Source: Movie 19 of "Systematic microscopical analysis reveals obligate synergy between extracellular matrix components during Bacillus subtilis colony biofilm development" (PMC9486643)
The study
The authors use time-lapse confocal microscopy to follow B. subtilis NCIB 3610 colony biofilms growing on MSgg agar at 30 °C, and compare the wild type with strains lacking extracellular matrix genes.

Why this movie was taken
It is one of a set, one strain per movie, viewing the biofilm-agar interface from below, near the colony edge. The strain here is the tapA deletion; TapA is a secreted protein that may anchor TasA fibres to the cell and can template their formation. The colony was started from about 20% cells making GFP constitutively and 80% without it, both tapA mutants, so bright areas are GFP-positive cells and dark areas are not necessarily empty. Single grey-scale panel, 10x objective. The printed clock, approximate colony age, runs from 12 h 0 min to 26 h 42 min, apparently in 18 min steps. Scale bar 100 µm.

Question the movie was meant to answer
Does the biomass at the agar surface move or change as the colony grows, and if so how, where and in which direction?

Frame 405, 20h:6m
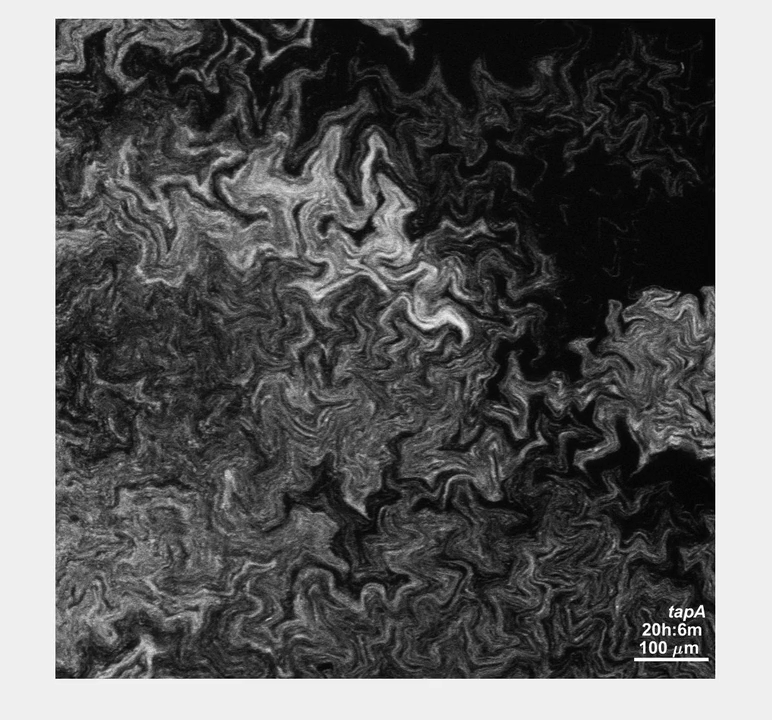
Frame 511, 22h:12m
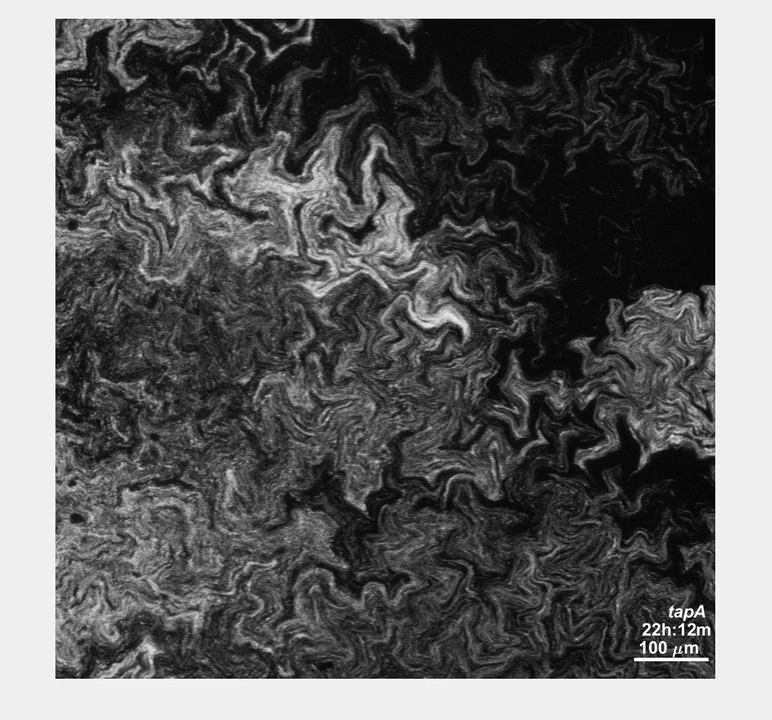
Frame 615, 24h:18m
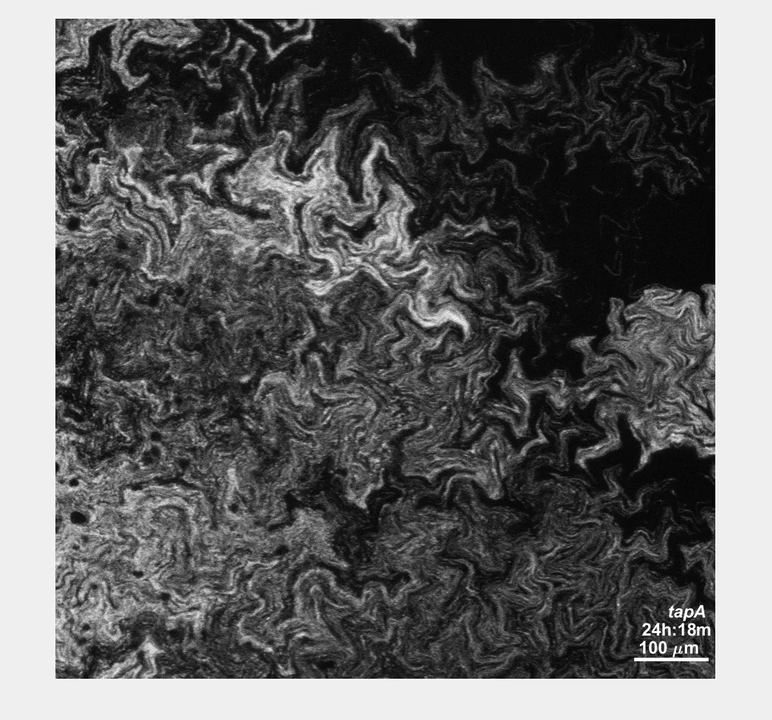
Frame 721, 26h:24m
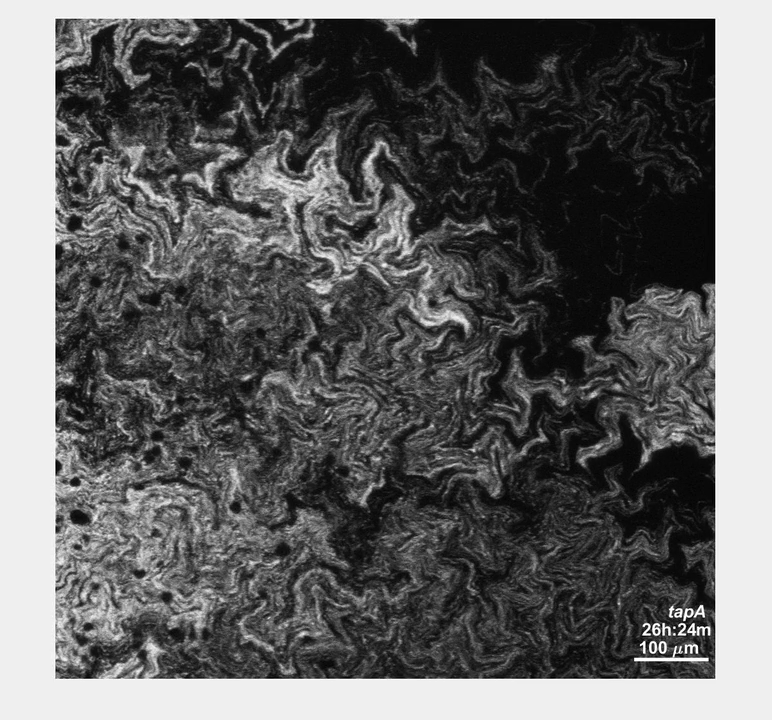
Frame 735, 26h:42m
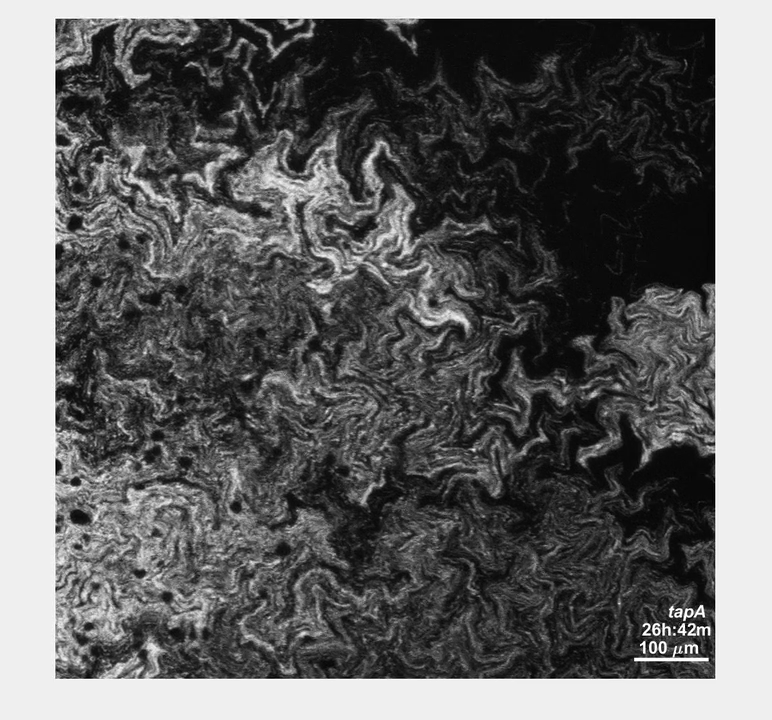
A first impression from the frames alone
Round gaps nucleate at fixed sites in a mechanically locked basal layer and spread outward with age. Seen: from about 20 h, dark round holes, mostly 10-15 µm, appear in GFP-positive biomass that was continuous before. They multiply from one to well over a dozen, darken gradually and stay in place. They cut across bundles rather than following unlabelled lanes, and neighbouring hairpins keep their course. The bright outer domain stays almost gap-free, so the gradient is not only a matter of label visibility. Inference: clustered lysis, fluid or gas blisters lifting cells off the agar, or plaque-like prophage lysis. The background explains none of these. A narrow size range at scattered sites suggests discrete nucleation rather than uniform starvation.

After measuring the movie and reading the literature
Round holes open inside ageing bacterial biofilms
In films of Bacillus subtilis seen from below, round gaps mostly 10-20 micrometres wide open in the older part of the colony from about 15-24 hours, in all 4 mutant strains that could be checked (one field each, one of them by eye only); why they open is untested.

What cannot be tested comes first: the cause. These movies carry one GFP channel in projection, with no death dye, second label or fluid and gas imaging. Only the appearance and behaviour of the holes are seen.

Round holes do open at the base of the tapA colony. The file holds 50 contrast-stretched time points, so each hole was measured against its surroundings. Strict round dips number 3-7 per frame from 13 to 21 h, a floor set by dark lanes (14 at 12 h), and reach 32 at 26.7 h; 25 of the 32 lie in the inner third. Per labelled area, 23 cleaned holes fall from 129 per square millimetre inside to zero outside, so label position does not explain the gradient.

The holes are not peculiar to tapA. sipW and tasA, one field each, end with 56 and 57 strict hits from 6 and 7. bslA gains a few clear holes to the eye, but the detector finds no net rise there (9 at the start, 8 at the end). They form in moving biomass, so a "mechanically locked layer" is not needed. Wild type is too sparsely labelled to judge. Holes go with the surrounding biomass, closely in sipW and less tightly in tapA and tasA, which speaks against dirt.

Were chains pushed aside? A synthetic pushing cavity gave 3.6 um at the rim. Real holes gave 0.6 um in sipW and 0.2 um in tasA, with nothing beyond. In tapA the 0.9 um shift around smaller holes leaves partial pushing open, and real texture change may hide some motion. Cells lost, or lifted out of the imaged depth, in place is therefore an inference, shared between lysis or departure and a fluid or gas pocket. Growth is slow, and in tasA not yet level, so plaques are unlikely rather than excluded.

Two of the reader's ideas weaken. Onset in tapA shows no outward trend; sipW and tasA show a faint one. Spacing is compatible with random scatter, and the dips deepen gradually.

The source text and legends, where read, describe no holes. Its Fig. 7A shows similar dark dots in wild type at 48 and 72 h, perhaps the same feature; Fig. 7B shows none obvious in mutants. Other figures were not opened. Of the papers opened, those on cannibalism, cell ejection and channels come nearest, but none of the passages read describes these voids; the study of localized cell death recalled from memory was not reached. Replicates, untouched epsH and tapA tasA fields, and a death dye would decide it.

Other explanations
Fixed dirt/condensation/optics (~4%): against - holes go with the biomass in sipW and less tightly in tapA and tasA; age- and region-dependent; recur. Cell-free agar control does not exist.
Unlabelled cells present from the start: against - mean ratio at final hole sites 0.86-0.91 at 12 h; 11-19% of hits were such lanes and were removed.
Unlabelled clones or objects growing in-plane (~8%): against in sipW and tasA (little push); not excluded in tapA. Unlabelled cells arriving vertically not excluded in any strain.
Display stretch: against - holes grow where no dip existed; ratios cancel gain but not an offset (~3%).
Gas or fluid pocket (~40%): for - round, scattered, slowing growth; the paper describes fluid-filled cavities. Against - no bright lifted rim. Neither gas nor fluid was imaged.
Phage plaques (~5%): for - strains built by SPP1 transduction. Against - slow growth, about 1 um/h in radius or less after the first hours; prophage carried by all cells should give immunity (established knowledge). Not tested; no level-off in tasA weakens the growth argument.
Mineral crystals: not tested.
Mechanical locking as a requirement: not supported - the bslA holes, by eye, form in biomass that moves.

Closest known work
Nearest opened: PMC9486643 (source), whose Fig. 7A shows similar static dots in WT, undescribed. Left as new: the time course, growth, gradient per labelled area, and recurrence in 4 mutant fields.
PMC13343845 (opened by passages): cannibalism toxins and dead-cell populations in B. subtilis colonies; local death shapes biofilms, but the passages read show no growing 10-20 um holes.
PMC13524836 (opened by passages): B. subtilis biofilms in microfluidics locally eject motile cells by gamma-PGA pressure; same in local cell loss, different in setting and geometry.
PMC7823598 (opened by passages): biofilm-agar channels and topography; no round holes in passages read.
Asally et al. 2012, localized cell death under B. subtilis biofilms: a lead from memory; a title search did not return it, so it was not compared and could lower the novelty.

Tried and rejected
Loose detector: 20-35 false hits per tapA frame from dark lanes; tightened, lanes dark early dropped. Outward spread in tapA: rejected. Clustering: not supported; sipW 45 vs 45 um, tasA 54 vs 47 (95% 40-54), tapA 53 vs 62. Plateau of growth: withdrawn as a general claim, tasA still growing. Pushing test: checked on synthetic cavities, firm-ish for sipW and tasA, not for tapA. bslA count by detector: no net rise, so kept as by-eye. WT panel: abandoned, label 26%. A check gave no output and was redone.

